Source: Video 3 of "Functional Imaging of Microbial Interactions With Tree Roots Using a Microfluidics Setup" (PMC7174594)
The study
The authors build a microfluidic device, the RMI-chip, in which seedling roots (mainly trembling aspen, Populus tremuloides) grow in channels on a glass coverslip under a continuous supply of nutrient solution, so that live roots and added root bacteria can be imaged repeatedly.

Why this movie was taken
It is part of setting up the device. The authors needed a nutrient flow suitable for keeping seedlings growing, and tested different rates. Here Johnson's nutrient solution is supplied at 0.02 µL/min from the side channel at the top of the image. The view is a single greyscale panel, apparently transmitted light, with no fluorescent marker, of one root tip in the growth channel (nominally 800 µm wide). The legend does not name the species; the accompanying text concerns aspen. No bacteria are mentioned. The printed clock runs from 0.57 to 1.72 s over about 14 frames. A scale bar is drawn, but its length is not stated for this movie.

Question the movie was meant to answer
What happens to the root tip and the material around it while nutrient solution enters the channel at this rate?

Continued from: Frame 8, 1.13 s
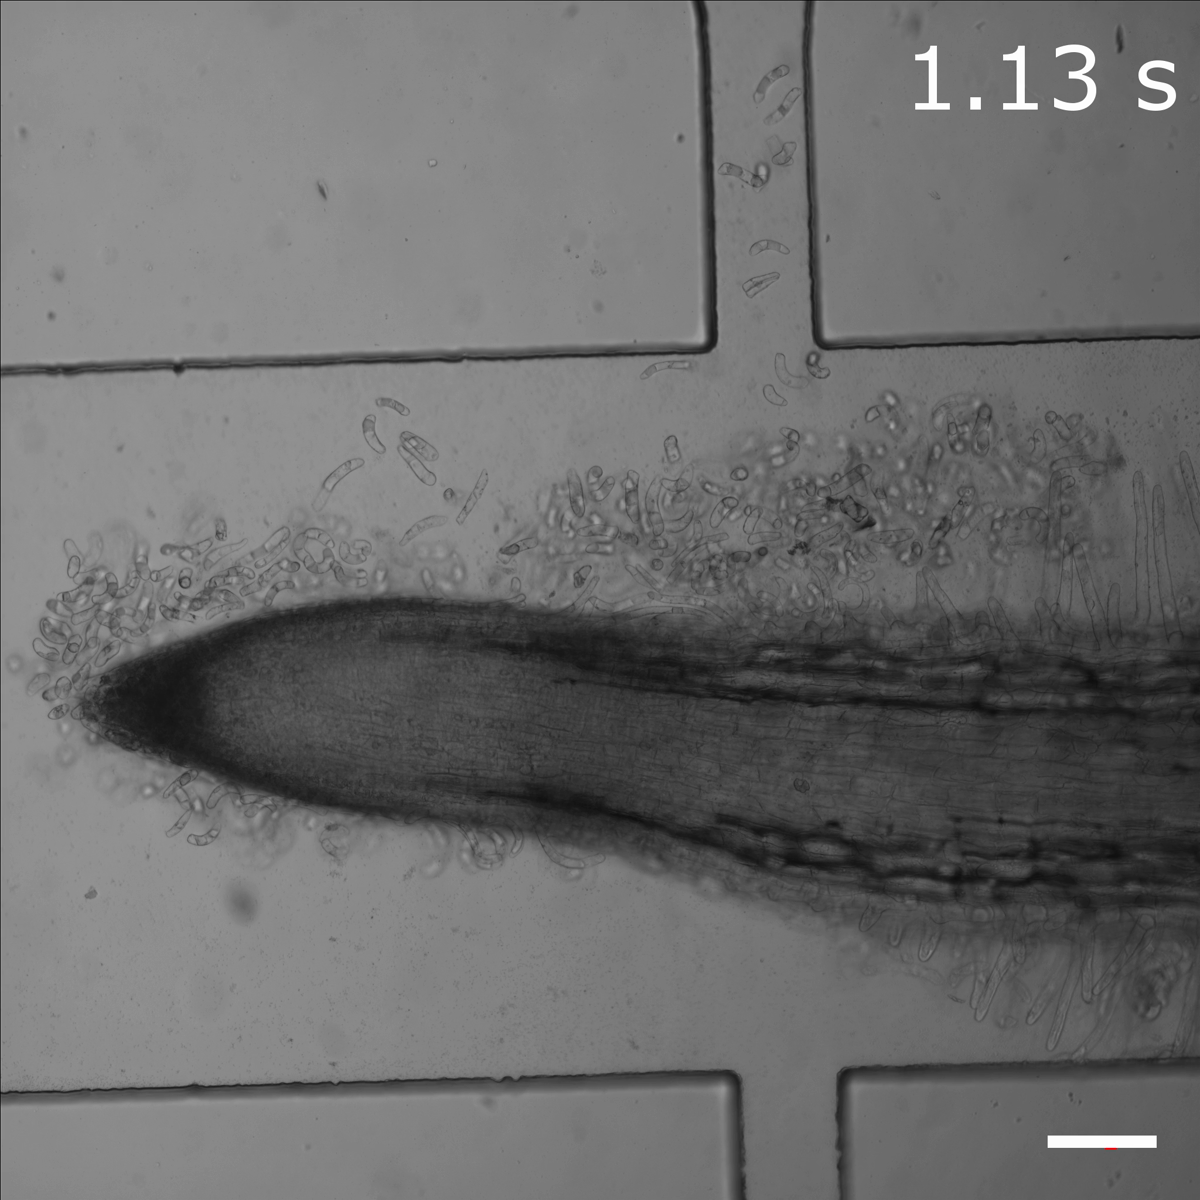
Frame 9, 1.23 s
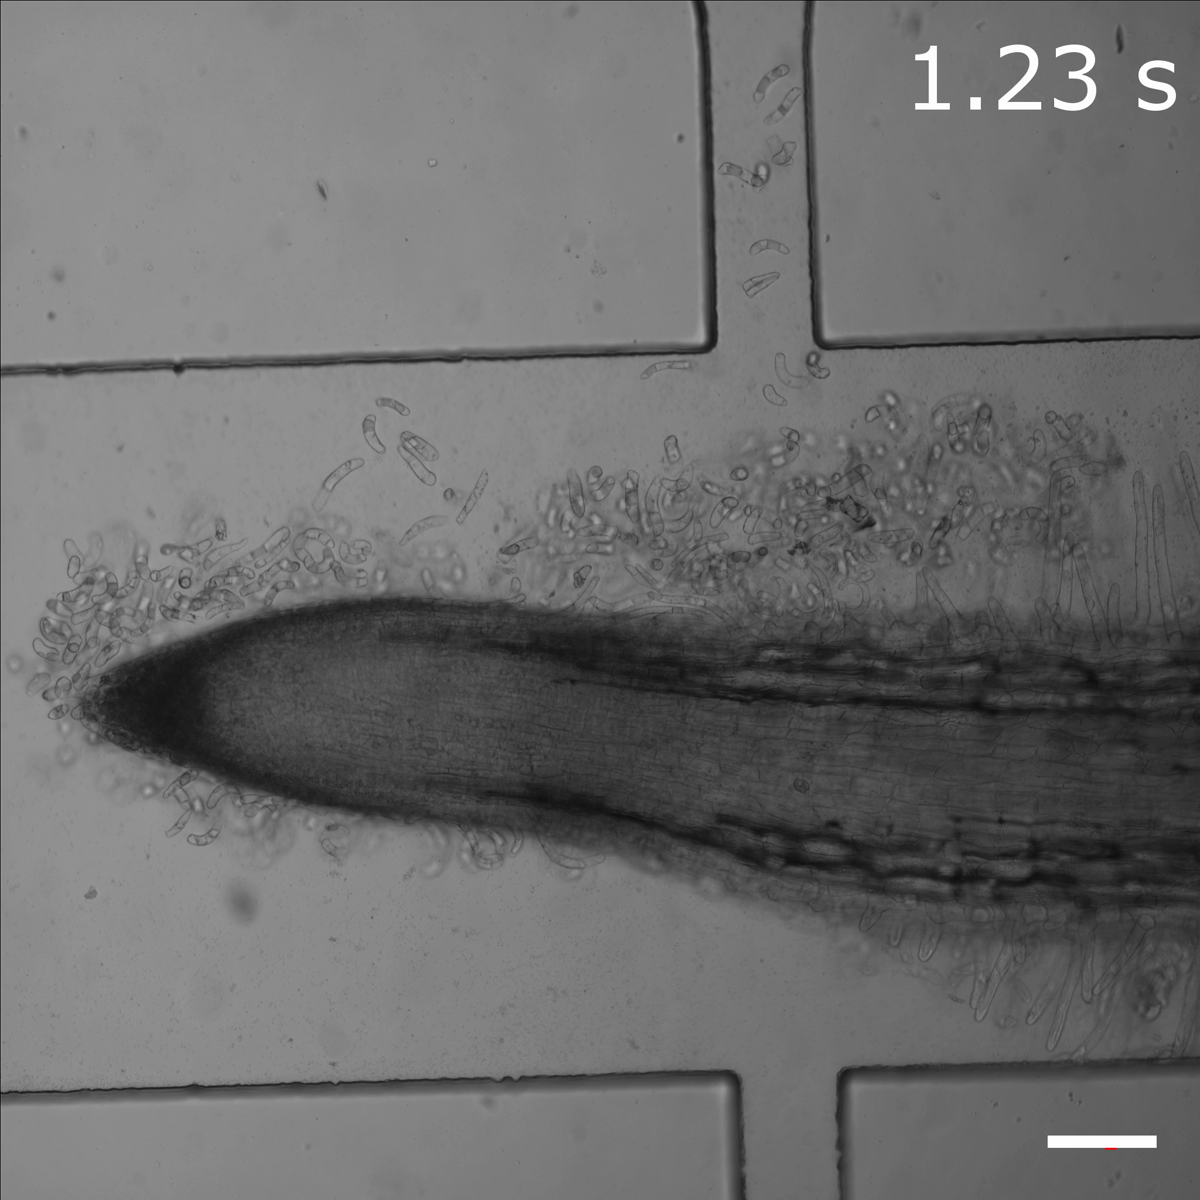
The second surge has passed its peak, and the loose border cells begin to move back. Inlet cells still stand 0.9 to 2.9 µm from their first positions and gap cells up to about 1 µm. The cells crowding the cap keep their places, curvature and focus, and the cap has visibly released no new cell.

That stillness now means more, because the rocking gap cells lie close to the cap's crowd. Solution is moving nearby, yet the crowd does not follow.

Focus offers a second clue to what holds them. Blurred border cells lie beside sharp ones on both flanks, so they sit at several depths, and some have no visible contact with the root. Plant cells are usually slightly denser than nutrient solution, so unsupported ones should have settled within minutes. Those still at other depths are probably held in transparent mucilage, or propped on neighbours or the root above or below the focal plane. The loose inlet and gap cells, mostly in focus together, probably lack that support.

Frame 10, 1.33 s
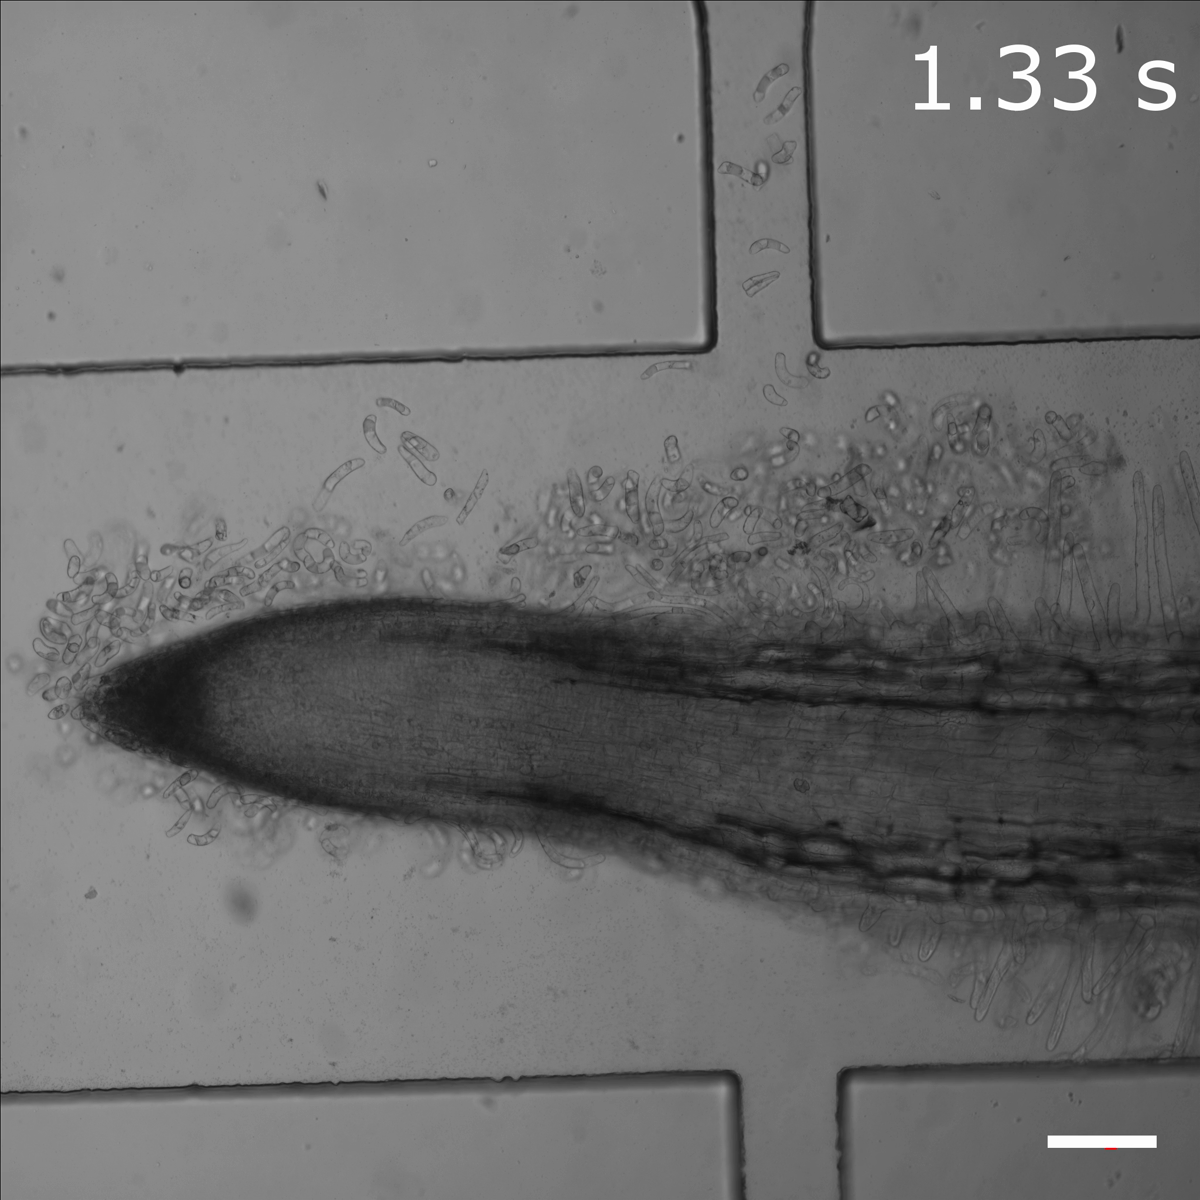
The solution is drawing back again, and the loose border cells go with it. Inlet cells have returned to within 0.2 to 1.5 µm of their first positions and gap cells to within about 0.4 µm, while the bank, hairs and root stay still.

The positions of the loose cells also hint at earlier events. Border cells cannot swim, so those now upstream in the inlet were probably carried there by a past backflow, perhaps during filling or handling. Back-strokes like this one are too small, at a few micrometres each, and nearly cancelled by the surges before them.

The bank beside the hairs may have a different origin: a growing root pushes its cap forward and leaves shed cells behind, so this bank could mark where the cap used to be. In other species border cells are likewise found well behind the tip (PMC11811504). Its position mainly on the inlet side suggests that fluid or handling also shifted it. Neither event is visible here.

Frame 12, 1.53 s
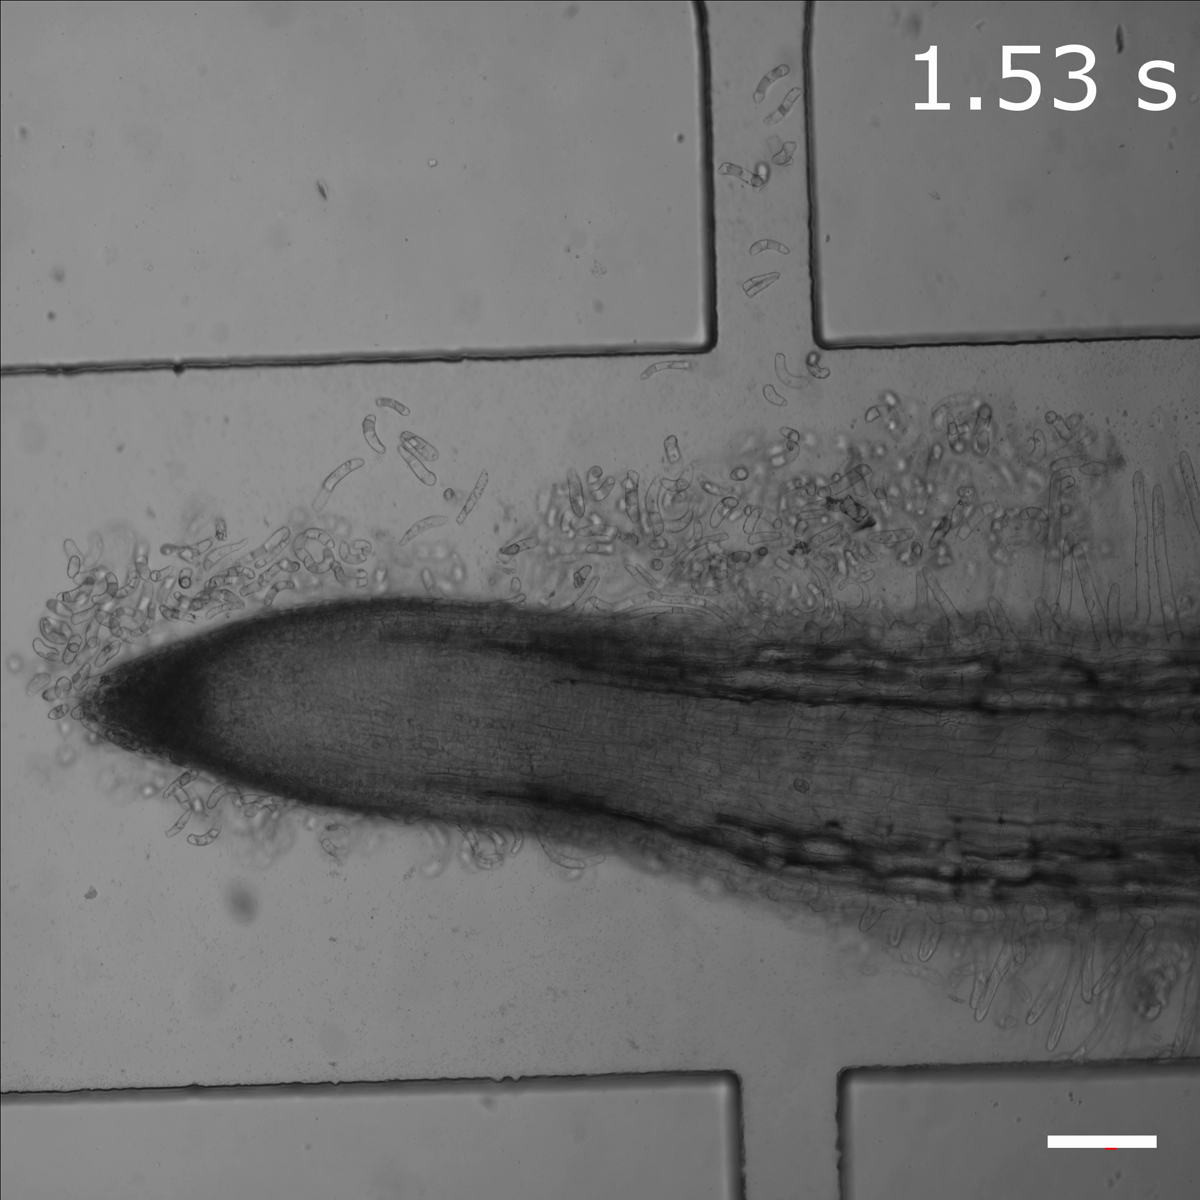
A third surge carries the loose border cells toward the root. They reached the end of their back-stroke near 1.42 s, and by 1.53 s the inlet cells stand 1.1 to 2.9 µm forward of their first positions, with gap cells up to about 1 µm toward the tip. The rhythm is steady, a little over two surges per second.

The most mobile inlet cells did not return fully: this back-stroke left them about 1 µm inward, compared with about 0.5 µm after the one before. They may be ratcheting slowly inward, which is the direction expected for a supplied solution. The cells nearest the wall show much less of this.

The collapsed cells in the bank hold their places, and the hairs stay straight. The rocking therefore reaches only cells that lie free, and the solution does not visibly tug on those gathered beside the root.

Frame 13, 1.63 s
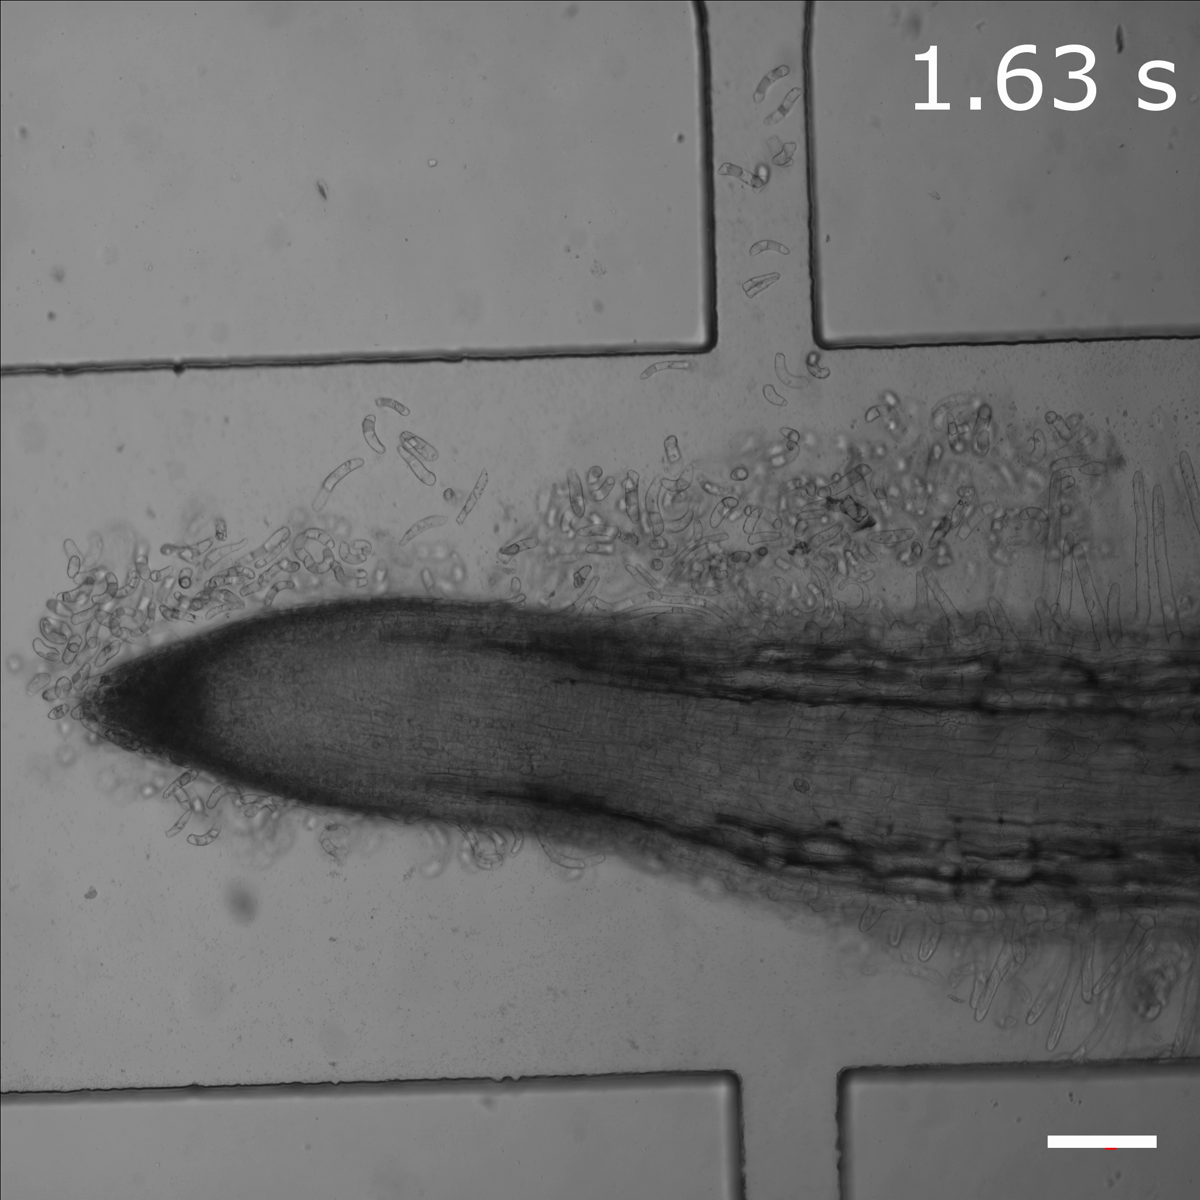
The third surge is at its height. Inlet cells stand 1.3 to 3.8 µm from their first positions and gap cells up to 1.3 µm, the farthest of the movie for the most mobile ones. In the gap, the swing shrinks to about a quarter of a micrometre in the cell nearest the bank. Solution near the bank is therefore probably slowed, or that cell is partly held, perhaps by the edge of the same mucilage.

The bank's inner side suggests another support for its cells besides mucilage. There the epidermis carries low bulges and short, tapered hairs reaching toward the shed cells, with much longer hairs farther back. This gradient reflects age, because new hairs start nearest the tip. In Arabidopsis hairs lengthen by up to 1 to 2 µm per minute (PMC7504304), too slowly to see here. Hairs growing into the bank could prop or snag its inner cells, and would slow solution close to the root. The outer cells lie beyond these short hairs, so they need another explanation.

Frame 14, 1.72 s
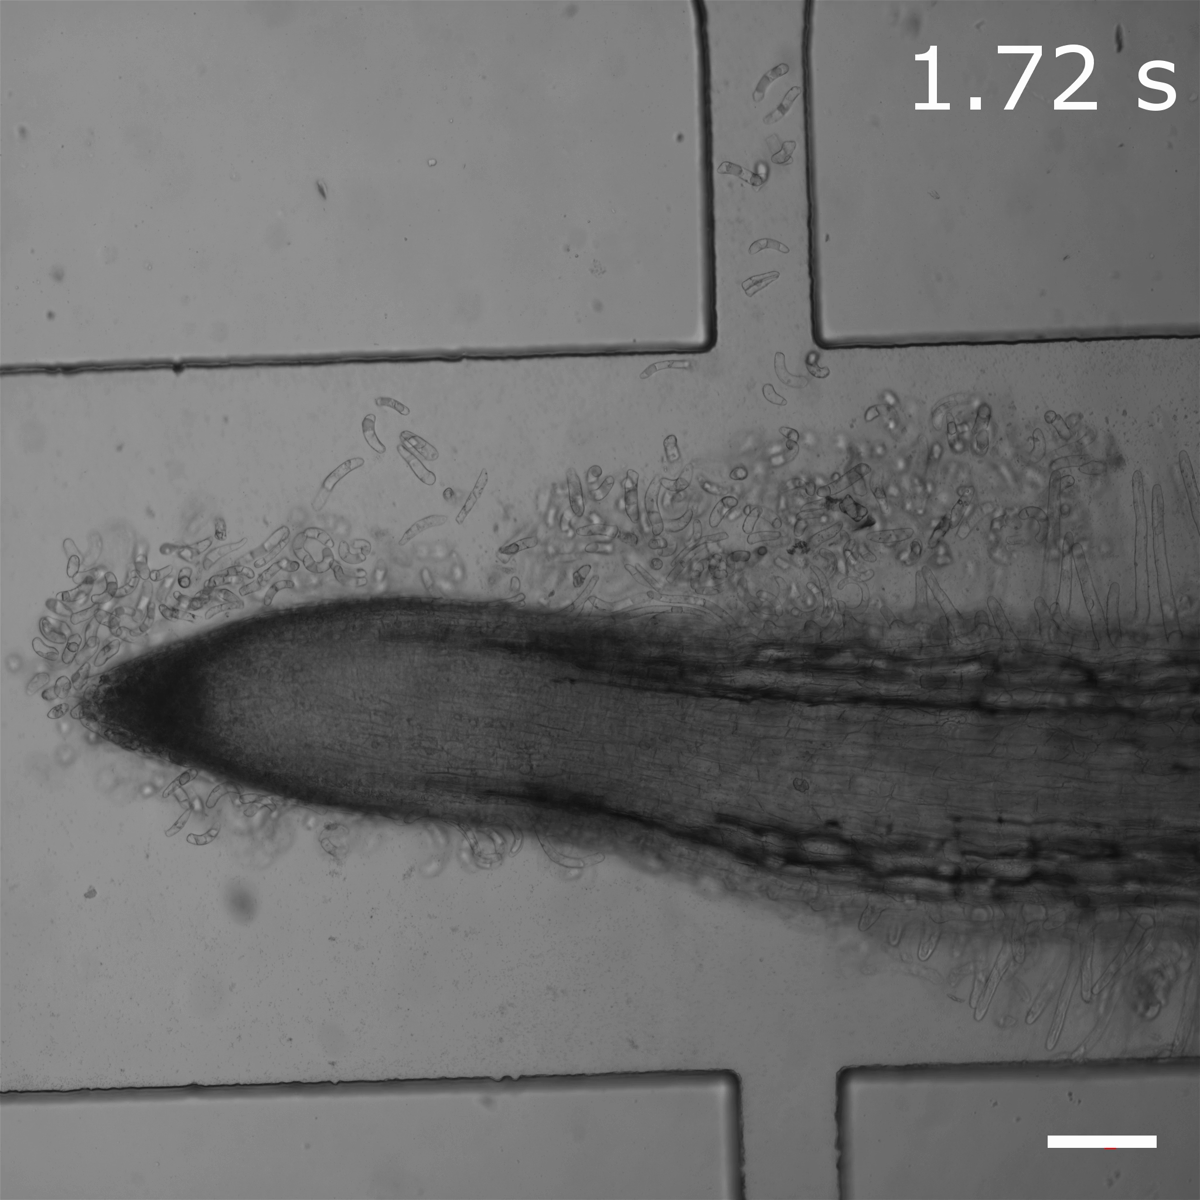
The loose border cells end the movie on another back-stroke, with inlet cells 0.6 to 2.4 µm from their first positions and gap cells about 0.7 µm or less. Over the whole movie they rocked about 2.3 times per second. Beneath that swing they crept inward and then tipward by up to about 1 µm/s, fastest in the inlet. A slow net supply would do this, but just over a second of rocking, and similar slow movement in the authors' unperfused chip, leave it uncertain.

The cells crowding the cap keep smooth, plump outlines, consistent with intact turgor. Their curves face different ways even between neighbours, so the shape was probably set as their walls grew rather than by bending in a current.

The root, hairs, cap crowd and bank are where they began, to within about 0.1 µm. Shed cells near the root are thus held against a disturbance that moves free ones. Whether this supply sustains growth or slowly washes border cells away would need minutes to days of observation.

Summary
The root tip works as a renewing front. Its cap covers the dividing meristem and sheds border cells, while behind it cells lengthen in files and epidermal cells grow hairs, short nearest the tip and longer farther back. In other species, mucilage holds shed cells near the root, where they lubricate the tip and influence microbes. Here they crowd the cap and form a dense bank on the inlet side, with a few loose in the inlet and in the gap above the cap.

From 0.57 to 1.72 s, the loose cells rock with the solution. Inlet cells swing 1 to 3 µm toward the growth channel and back, about 2.3 times per second, with surges peaking near 0.72, 1.13 and 1.6 s. Loose cells in the gap swing by up to about 1 µm, toward the tip and back, at the same moments. The bank, the cap's crowd, the hairs and the root do not follow. Growth is too slow to see in 1.15 s.

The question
The movie answers the question partly. At the nominal 0.02 µL/min, solution in the inlet moves, mostly back and forth, and it rocks free border cells. It causes no visible displacement of the root, hairs, bank or cap crowd, to within about 0.1 µm. The frames at 0.57, 0.72, 0.96, 1.13, 1.42 and 1.63 s show the swing best in the inlet cells, and the still bank facing them gives the comparison.

The swing turns tipward outside the inlet, so solution probably takes the open path past the bank. The most mobile inlet cells also creep inward by about 1 µm/s, which fits a slow net supply but is not proof. The cause of the rocking is not shown: a pulsing pump is possible, but liquid also drifts back and forth in the authors' bead movie without perfusion. The authors report that this rate did not affect growth and preserved cap, hairs and mucilage; a movie this short cannot test that.

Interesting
Free cells rock while the bank, closer to the inlet mouth than the gap cells are, stays still. I am sure of the contrast. It suggests that mucilage or contact between neighbours holds the bank as one mass, though adhesion to the glass could help in its lowest layer. Pectinase or a mucilage stain, with beads to map the flow, would separate these.

The rocking is rhythmic, and in the inlet its speed exceeds the nominal mean flow. I am sure of the rhythm but not its source. Filming with the pump on, off and at another rate, at the same frame interval, would show whether the rhythm follows the pump.

The shed cells lie unevenly, with a dense bank on the inlet side reaching back to the hairs. It could record earlier growth past shed cells, or displacement during filling. I am sure of the asymmetry but not its cause. Hours of time-lapse imaging with the inlet side reversed would help.

Many border cells look plump with crosswise partitions, while a few in the bank look collapsed. This suggests a mixture of living and dead cells, and perhaps short files shed together. I am moderately sure of the mixture and unsure about the files. A viability dye with a wall stain would test both.

Dark streaks along the outer tissue begin behind the meristem and may be gas-filled spaces carrying oxygen through this immersed root. I am only moderately sure, since dense walls or cell contents could look similar. Vacuum infiltration should erase gas-filled streaks, and oxygen microsensors could test their function.

